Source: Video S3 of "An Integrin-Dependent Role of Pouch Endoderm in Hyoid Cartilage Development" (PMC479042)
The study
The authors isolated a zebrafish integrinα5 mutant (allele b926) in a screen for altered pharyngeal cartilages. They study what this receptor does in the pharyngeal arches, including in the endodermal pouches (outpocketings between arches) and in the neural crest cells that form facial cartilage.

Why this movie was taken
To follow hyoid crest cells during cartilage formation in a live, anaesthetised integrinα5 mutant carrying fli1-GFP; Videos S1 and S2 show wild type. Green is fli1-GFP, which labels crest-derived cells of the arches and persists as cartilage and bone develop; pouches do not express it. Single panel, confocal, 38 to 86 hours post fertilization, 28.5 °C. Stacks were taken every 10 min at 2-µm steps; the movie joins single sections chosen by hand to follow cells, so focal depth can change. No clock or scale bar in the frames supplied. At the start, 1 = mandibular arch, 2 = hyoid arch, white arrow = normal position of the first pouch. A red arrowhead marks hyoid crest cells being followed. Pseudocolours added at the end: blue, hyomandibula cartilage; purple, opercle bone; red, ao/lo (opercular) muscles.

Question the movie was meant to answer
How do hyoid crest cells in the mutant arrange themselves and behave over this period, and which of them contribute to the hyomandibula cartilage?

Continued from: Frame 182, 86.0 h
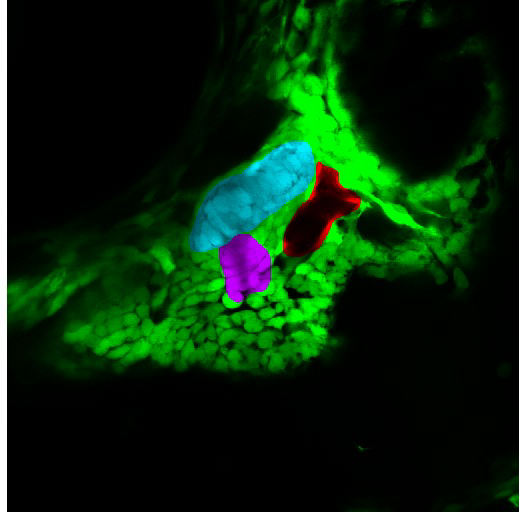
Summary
Hyoid crest builds the hyomandibula, while unlabelled muscle tissue forms between crest-derived connective tissues. This integrinα5 mutant starts with plentiful, mostly rounded fli1-GFP hyoid crest, but lacks the deep pouch cleft seen between the arches in the wild-type film. There the tracked cells form a compact wedge several cells thick against the pouch; here they form a thin sheath in front of an oval unlabelled space. Scattered divisions occur, one within the front crest at 53 h. From about 57 h the dorsal crest behind the tracked cells smooths into a nearly seamless condensation, clearest after 61 h. Rounded-polygonal, probably chondrocytic outlines appear from 68 h, and a thin boundary, probably perichondrium, extends from the front by 71 to 75 h and arcs over the cartilage by 78 h. Behind it, crest partitions muscle compartments and forms attachment-like processes by 75 h. At 86 h the authors outline one compact hyomandibula, an opercle at its ventral end and opercular muscle. Losing this receptor spares much hyoid differentiation but is accompanied by poor local packing near the missing pouch and a small hyomandibula. The opening image is held, so early times may be up to 5 h too late, shrinking to under 1 h by 81 h.

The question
The movie answers much of it. The cartilage appears to come from the front dorsal mass that condenses behind and below the tracked cells (57 to 86 h). The tracked cells line the oval space by 45 h, are small separate cells in front of the condensation by 58 h, form a strand at 64 h and lie against it as a shelf from 70 h. The gap beside them lasts to about 70 h, a boundary then grows between them, and at 86 h they lie outside the outlined hyomandibula. In wild type the corresponding cells compact early and end inside the plate, whose outlined area is about three times larger if magnification is equal. Exclusion is thus likely, not certain, because hand-chosen sections break individual lineages. I saw no clear cell death, but cannot exclude it: in pax1a mutants, which also have a defective first pouch, death rises among front hyomandibular progenitors (PMC11919851). The film cannot say whether the receptor acts in pouch or crest. Wild type also forms a symplectic rod; none is outlined here, but this depth cannot prove it absent.

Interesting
1. The oval space behind the tracked cells (38 to 54 h) could carry the facial nerve, which normally passes through a foramen in the hyomandibula. The wild-type plate encloses a foramen-like hole and the mutant outline does not. Severe pax1a mutants likewise lose the foramen and the plate in front of it (PMC11919851), so crest in front of the nerve may have failed to join. The identity of the space is speculative; nerve labelling with three-dimensional imaging in both genotypes would test it.

2. The mutant hyomandibula cells are rounded polygons rather than neat stacks, but so are the wild-type ones; in wild type only the symplectic rod stacks, from about 70 h. The difference seems to arise earlier, when crest packs against the pouch. I am moderately sure of the comparison, from one animal of each genotype. Membrane labelling and crest or endoderm transplants would show whether pouch contact drives packing.

3. Fine GFP-positive processes converge beside the muscle compartments at 75 h and resolve into a bright spindle by 79 h. They may be tendon attachments that form without zygotic integrinα5, though a vessel is possible. The processes are clear, their identity uncertain; tendon (scleraxis), endothelial and muscle markers would separate these.

